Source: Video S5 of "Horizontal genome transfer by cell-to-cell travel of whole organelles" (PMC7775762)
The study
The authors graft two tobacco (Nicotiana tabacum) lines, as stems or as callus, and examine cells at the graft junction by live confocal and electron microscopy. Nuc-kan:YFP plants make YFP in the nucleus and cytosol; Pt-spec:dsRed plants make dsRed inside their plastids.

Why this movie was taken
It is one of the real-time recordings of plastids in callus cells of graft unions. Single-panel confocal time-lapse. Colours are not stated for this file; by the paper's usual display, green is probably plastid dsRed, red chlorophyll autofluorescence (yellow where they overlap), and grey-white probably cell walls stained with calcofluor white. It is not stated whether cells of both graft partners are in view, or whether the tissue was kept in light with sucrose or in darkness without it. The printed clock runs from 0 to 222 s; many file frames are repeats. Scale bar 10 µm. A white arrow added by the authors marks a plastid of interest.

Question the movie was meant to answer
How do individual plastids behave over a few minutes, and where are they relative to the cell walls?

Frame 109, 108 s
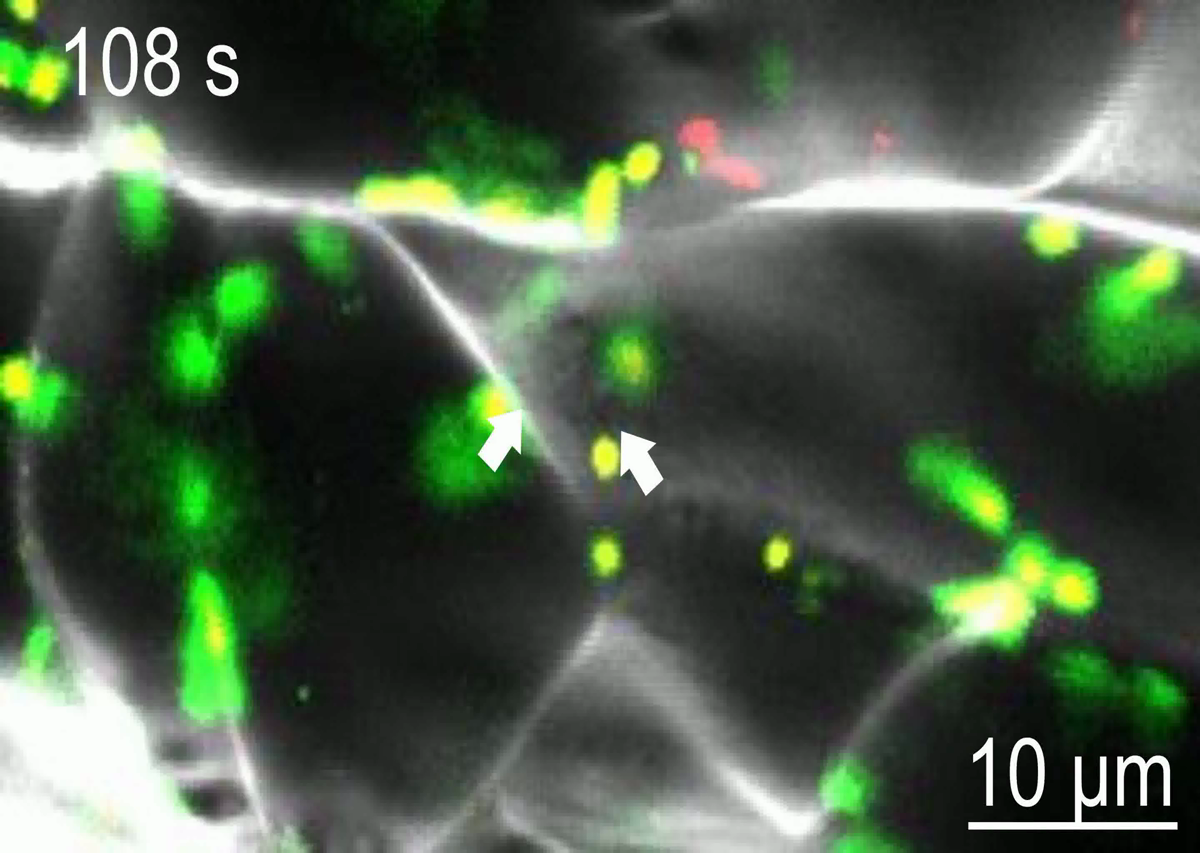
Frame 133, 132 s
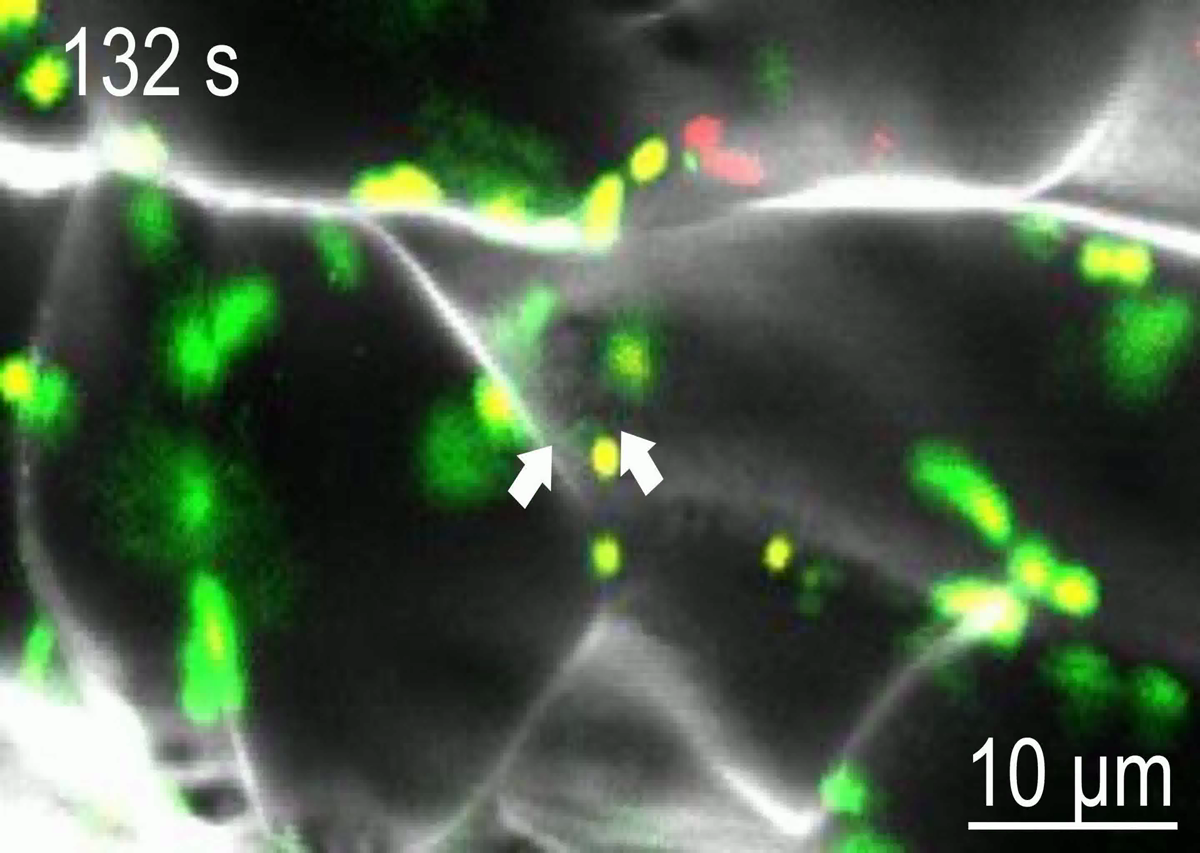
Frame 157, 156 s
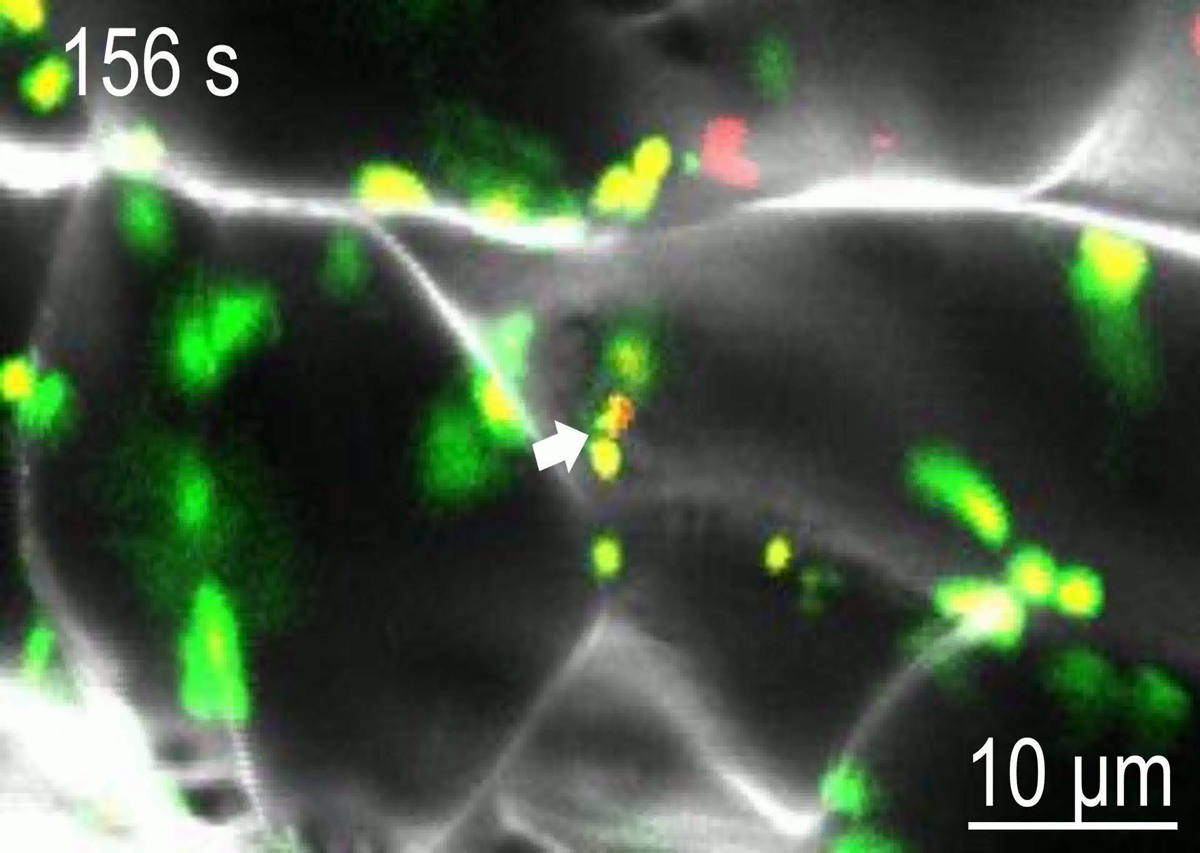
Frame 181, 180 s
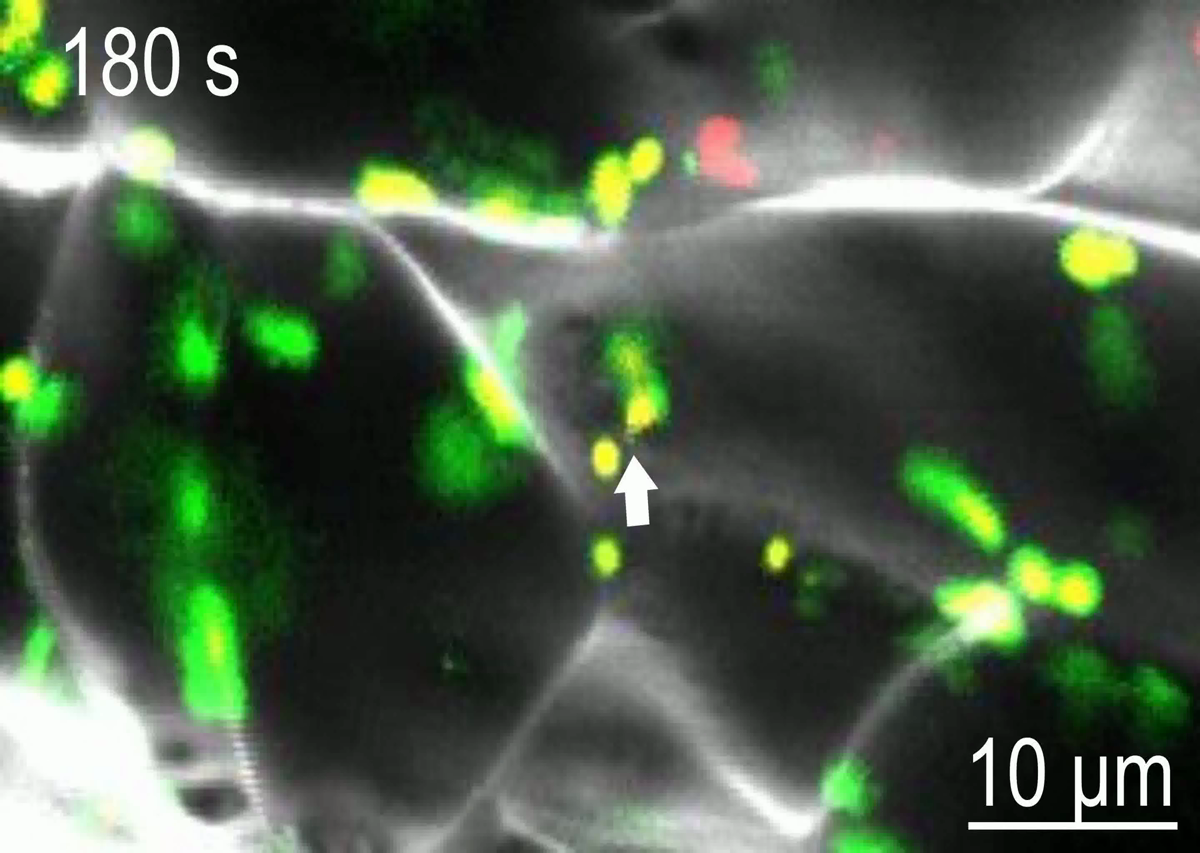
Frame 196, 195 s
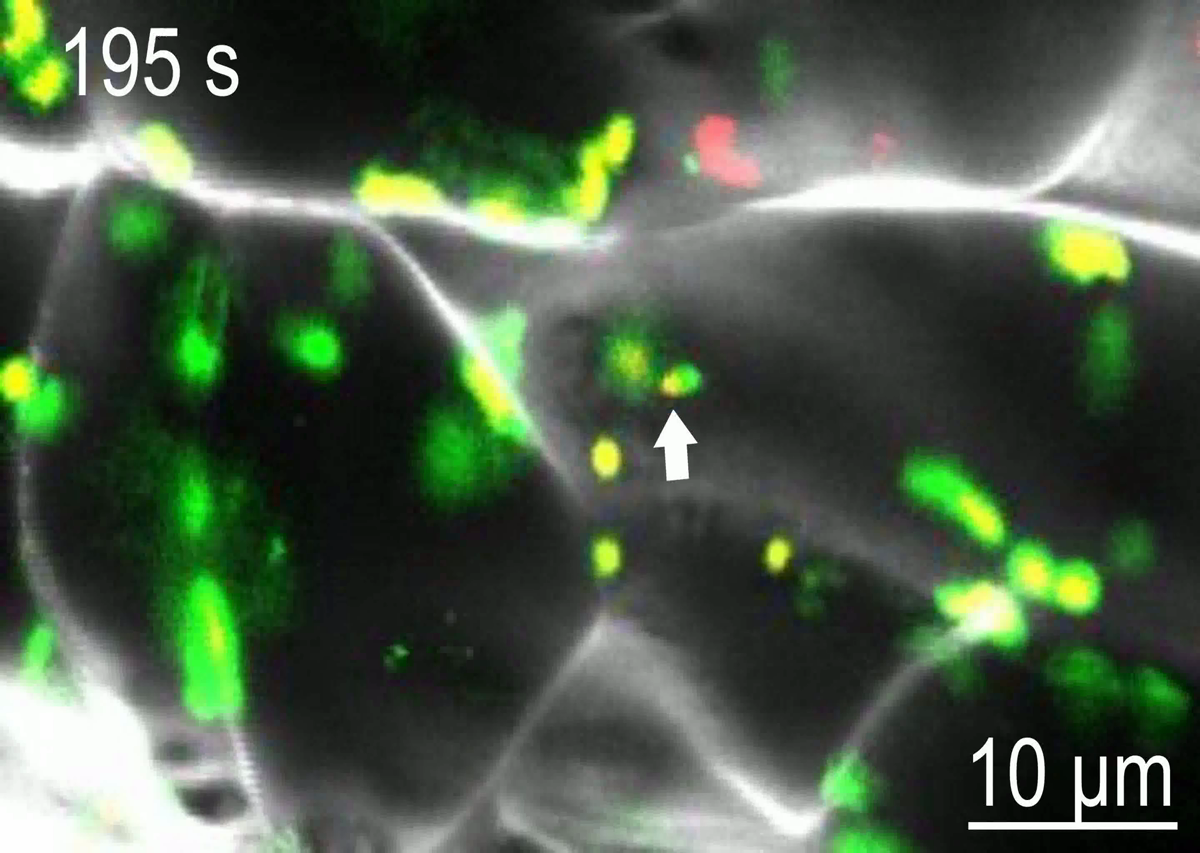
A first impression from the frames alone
A labelled body appears beyond the oblique wall after signal briefly spans the gap: candidate plastid passage. Seen: a dsRed edge advances along the wall and faint signal crosses the gap at about 129-132 s. A ragged band spans the gap at 147 s, and a body with both signals sits on the far side by 153-156 s. Authors' reading: a plastid passes through a wall pore. Against a simple passage: far-side specks at 144 s precede the mid-gap band, no pore is resolved, and by the earlier notes' measurements the lobe's chlorophyll area grows instead of falling. A whole small plastid other than the lobe could have crossed, or a far-side plastid could have entered focus. Passage of an organelle within seconds would be striking, so the origin deserves direct measurement.

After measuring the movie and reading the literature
Plastid seen beyond wall; crossing not resolved
In one event in one movie, a small labelled plastid appears beyond a cell wall in a tobacco graft after faint signal flashes across the gap, as the authors report, but the movie does not follow one object through a visible hole, and a plastid drifting into focus could look much the same.

This rests on one event in one movie. The tests that would settle it (z-stack, photoconversion, electron microscopy of this wall) cannot be run on the file, and two tests that could be run went against a simple passage.

In callus at a tobacco graft, a large plastid lobe lies against an oblique wall, with a small stationary plastid beyond the gap. The authors mark the gap as a pore through which a plastid travels.

Seen: with arrows masked, 5 of 5 images from 114 to 126 s have no gap dsRed above threshold. It appears faintly at 129-132 s, without chlorophyll, and fades. At 141-144 s signal grows on the far side. At 147 s a ragged band with both signals lies in the gap. At 150 s most of it has gone. At 153 s a chlorophyll-rich body sits by the stationary plastid and is large by 156 s. It stays beyond the wall to the end. The first reader's description holds.

Against passage: the lobe's dsRed and chlorophyll do not fall when the body appears, so the lobe is probably not the traveller. Far-side signal precedes the band, and the 150 s image breaks the track. The wall stain has no notch, although this measure had no positive control. The gap also carried lobe glow early in the movie.

Against focus entry: the gap signals come at the right place and time, and the 147 s speck is larger than any listed control speck, though specks occur at similar rates per area in the neighbouring cell. A body in the upper cell grows into view similarly, but its route was not established. A patch beyond the wall dims as the body appears, but begins earlier and later recovers.

By eye, S3 shows one continuous track, while S4 has a blinking spot beside a persisting donor. S1 and S2 do not test this.

The paper reports and plots the event in Fig. 8B; its panels seem to run about 21 s earlier than the movie clock and omit the near-blank image (inference). Graft-partner markers are cited only for S3 and S4. Pores up to 1.5 um are shown elsewhere.

Untested: that all signals are one object, its side of origin, any pore, and the mechanism. I put passage at about 45% and focus entry at about 38%. The event is already published; only a caution on S5 is added.

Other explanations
(1) Entry into focus on the far side, about 38%. For: 144 s on, 150 s nearly off, 153 s on; no lobe loss. A body in the upper cell grows from 0 at 66 s to over 7 um2 at 108 s, but I did not exclude lateral arrival there. S4 looks alike by eye. Against: the gap signals at 129-132 s and 147 s must then be out-of-plane blur or coincidence, and the 147 s speck is larger than any listed control speck. No z data test it.

(2) Origin in the pale green patch beyond the wall in projection, about 12%. For: its summed dsRed falls from 963 at 141 s to 798 at 153 s and 597 at 171 s. Against: the fall begins before the body is seen (871 at 144 s), the patch fluctuates and recovers later, and no track joins it to the body.

(3) A fragment or stromule of the lobe, about 3%. Against: lobe dsRed and chlorophyll do not fall. A loss hidden by inflow from other planes cannot be excluded.

(4) Other, including compression or arrow artefact, about 2%. The arrow is white and masked, the signal changes while the arrow is still (129-138 s), and the body persists for about 70 s.

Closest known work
Nearest: PMC7775762 (source paper, opened in passages). Same event, reported as passage through a pore. What is left as new is only a caution on this one event: order of signals, near-blank 150 s image, no lobe loss, no resolved pore; the passages read do not discuss these.

PMC8138938 (opened in passages): volume electron microscopy of tobacco meiocytes, with two plastids inside one wide wall channel. Same: plastids within wide wall channels in tobacco. Differs: fixed meiocytes, no graft, no live passage.

PMC11577957 (abstract only, not opened): DNA transfer across Solanaceae grafts; no organelle imaging.

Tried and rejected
A kymograph was spoiled by the moving arrows and replaced by arrow-masked windows. Luma excess at 150 s was dominated by the arrow and not used. The lobe's apparent dsRed jump at 129 s in the unmasked count is the arrow leaving the window, so a fixed mask was used. The first window for the red upper body missed it and was corrected. Speck rate per area does not separate the gap from the neighbouring cell. Wall-notch search lacked a positive control. S3 and S4 were not measured, only viewed. Six literature searches found no independent live recording of plastid passage. No tool calls remained for further tests.

